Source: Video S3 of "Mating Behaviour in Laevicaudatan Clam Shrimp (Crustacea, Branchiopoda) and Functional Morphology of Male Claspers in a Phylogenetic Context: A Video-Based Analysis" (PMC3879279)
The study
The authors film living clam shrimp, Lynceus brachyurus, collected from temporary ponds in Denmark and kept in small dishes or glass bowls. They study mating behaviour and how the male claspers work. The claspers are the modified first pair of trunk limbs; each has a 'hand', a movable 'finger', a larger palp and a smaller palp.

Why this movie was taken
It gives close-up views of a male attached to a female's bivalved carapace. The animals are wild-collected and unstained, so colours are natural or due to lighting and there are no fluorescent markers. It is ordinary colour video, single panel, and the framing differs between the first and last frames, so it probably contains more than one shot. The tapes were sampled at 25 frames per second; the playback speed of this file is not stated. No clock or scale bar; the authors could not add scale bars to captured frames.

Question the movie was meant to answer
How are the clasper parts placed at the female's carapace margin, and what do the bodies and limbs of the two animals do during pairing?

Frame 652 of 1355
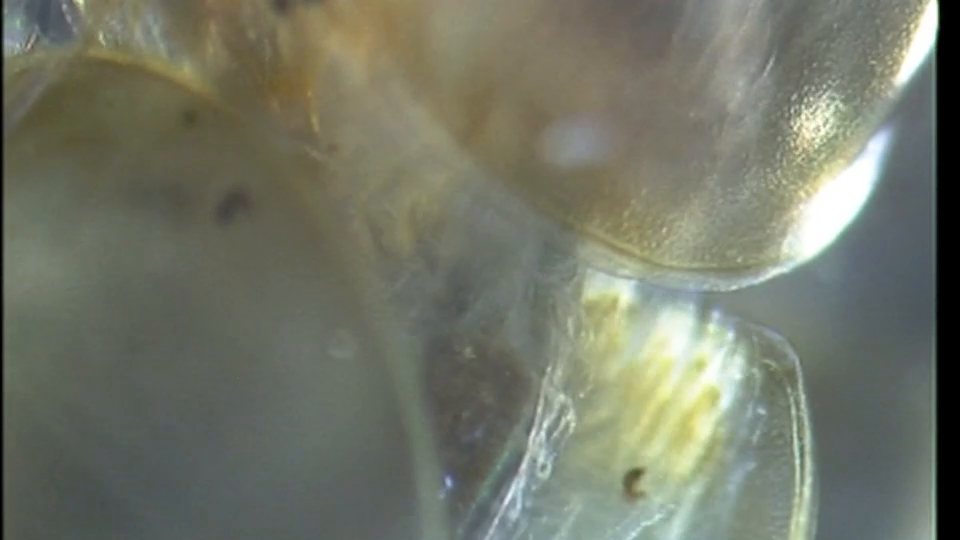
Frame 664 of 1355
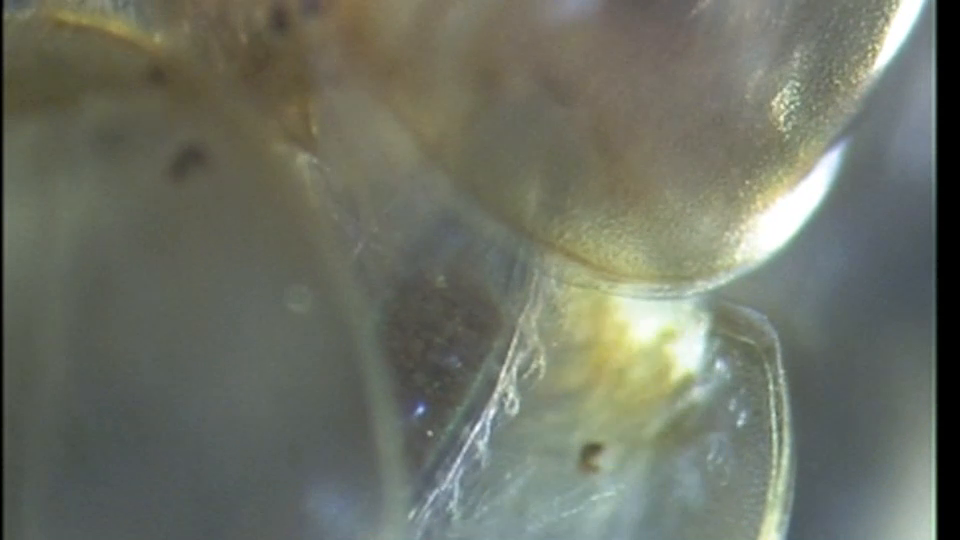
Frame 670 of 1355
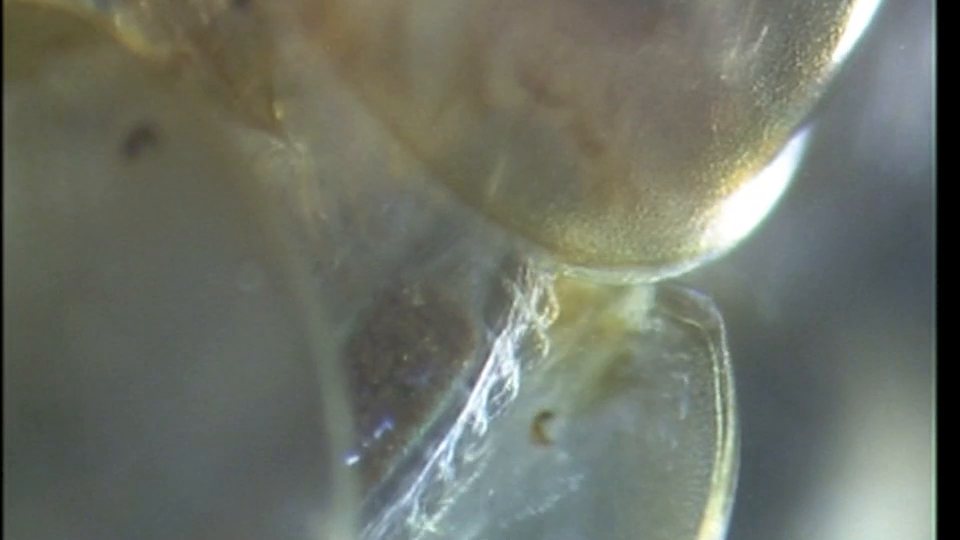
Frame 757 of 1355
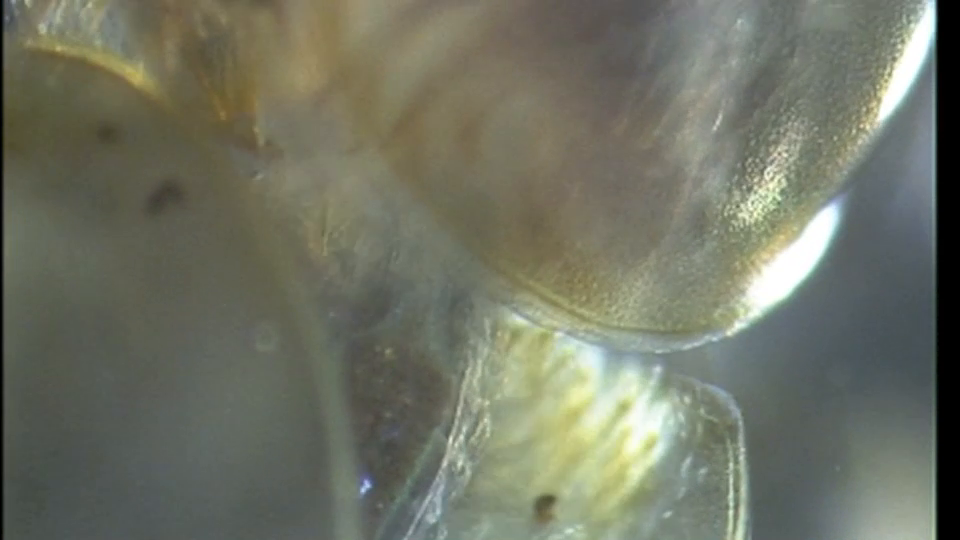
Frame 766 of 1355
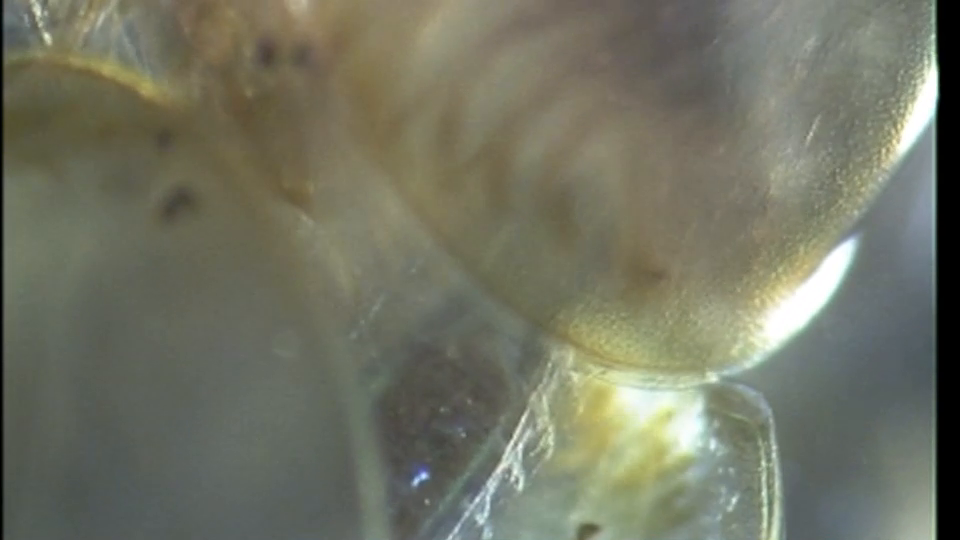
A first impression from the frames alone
Glint on her valve rises and falls with tuft size, suggesting the slow cycle is valve rocking or pumping. Seen: the granular highlight on her valve is bright when the tuft is broad (652, 658, 696, 757, 774). It is weak or absent when the tuft is reduced (670, 735, 844). The brightest patch on her rim persists throughout, which argues against a lighting change. Frame 766 is an exception, with glint lost while the tuft is still fairly broad, so the match may be imperfect or phase-shifted. Known: a specular highlight is very sensitive to surface tilt. Inference: the slow cycle of about 27-30 frames may be small periodic tilting of her valve, by body rocking or rhythmic valve opening, with the tuft appearing and vanishing partly because the view changes. The notes treated the tuft mainly as a beating male limb and mentioned sheen only in passing.

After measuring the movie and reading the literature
Female shell rocks as male works inside it
In one mating pair of clam shrimps, while the male's hind body was inside the female's shell, a glint on her shell came on six times, about once a second, each time the two animals' shells moved apart, which suggests her shell was being rocked.

What could not be tested comes first. This is one pair and one bout; the view is never end-on, the male's hind body was not itself tracked, and neither other movie offers a second deep insertion. Who drives the motion, and whether her valves gape, is therefore inference.

A male Lynceus brachyurus (lower) clasps a female (upper). Between about frames 583 and 856 his hind body is bent between her valves, the bout shown in Fig. 6A, before the only egg extrusion the authors saw. The reader noticed a glint on her shell that comes and goes with a yellow setose tuft at her margin.

The pattern is real. Measured relative to her rim, the glint comes on at 676, 694, 721, 745, 775 and 802, a period of 27.4 frames. In 6 of 6 complete episodes the shells are further apart than in both neighbouring dark phases; in 5 of 6 the tuft is larger. The gap follows the glint with r=0.82 (p=0.0006) and the tuft with r=0.69 (p=0.0002). Against this, the tuft link fails for yellow area in a window fixed to the female, frames 766-772 show a broad tuft without glint, and before about 661 the glint is steadily on. The firm relation is between glint and distance between shells.

Tilt was tested without using the glint. The texture of her valve shifts under the rim highlight, in phase with the glint, in three of three patches (r -0.45 to -0.62). The glint itself slides along the rim and her margin shifts. Change elsewhere on the valve is small. Some switches are nevertheless abrupt, and a limb blocking a lamp's reflection is not excluded.

The male is the likeliest driver: the paper says his hind body moved slowly dorsoventrally for about ten seconds here and that male movement spreads her valves, and the bout lasts 10.9 s at 25 frames per second. Valve pumping by the female has no specific support. In S2, clasping without visible deep insertion, the rhythm is weak. The earlier part of this movie is a poor control: tracking was unreliable and the limb-energy measure failed even where the rhythm is visible.

So the behaviour is in the paper. What I did not find there is its regular stroke of about 1.1 s and the accompanying shift of her shell. That is a modest addition, six cycles in one bout, akin to the thrusting known from Eulimnadia, whose primary papers I did not open. Five searches found nothing closer.

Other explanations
1. A limb or antenna partly blocking a lamp (about 0.15-0.2). For: abrupt switching; clipped glints at 721, 745, 790. Against: texture shift under the highlight, little change elsewhere on the valve, link to gap in 6 of 6. Not excluded.
2. The female's own valve pumping as driver (about 0.15-0.2). For: margin shift. Against: the paper says she holds the valves mostly closed unless spread. Not testable from this view.
3. Tuft is only a beating male limb with coincidental phase (about 0.1). Limbs do brush in this phase and the broad tuft at 766-772 fits, so beating probably contributes; it does not explain gap and glint.
4. Exposure change or whole-pair drift (<0.05 alone). Weaker correlations, p=0.06-0.09, but not zero.

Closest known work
PMC3879279 (opened; the source, and the nearest paper opened): same bout, same hind-body movement, and valve spreading. Left as new: a regular period of about 27 frames within the insertion and the in-phase shift of her shell. Its cited Eulimnadia texana thrusting studies (refs 7, 22, 23) were not opened and could report comparable rhythms; the source calls that thrusting faster and more forceful. Searches found no other paper on clam-shrimp copulatory rhythm; PMC7486962 and PMC9955068 were listed, not opened, and are unrelated by title and abstract.

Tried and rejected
- Female-rim-anchored yellow area as tuft measure: includes her yellow margin; no positive zero-lag link.
- Limb motion energy as control: no 27-frame peak before the bout (9% of power), but it also fails in the bout itself (14%, peak 13 frames), so it says nothing. The same measure after the bout (1030-1354) is equally uninformative.
- Pre-bout male-female tracking: spot tracker failed (NCC -0.32, peak at 25 frames not used). A second tracker on 310-571 (NCC down to 0.54) gave 23-27% of power at 22-34 frames: weak evidence of no rhythm.
- S2: 15-32% (movement), 12% (glint) against 64-85% in the bout.
- Exposure change: weaker and offset in time.

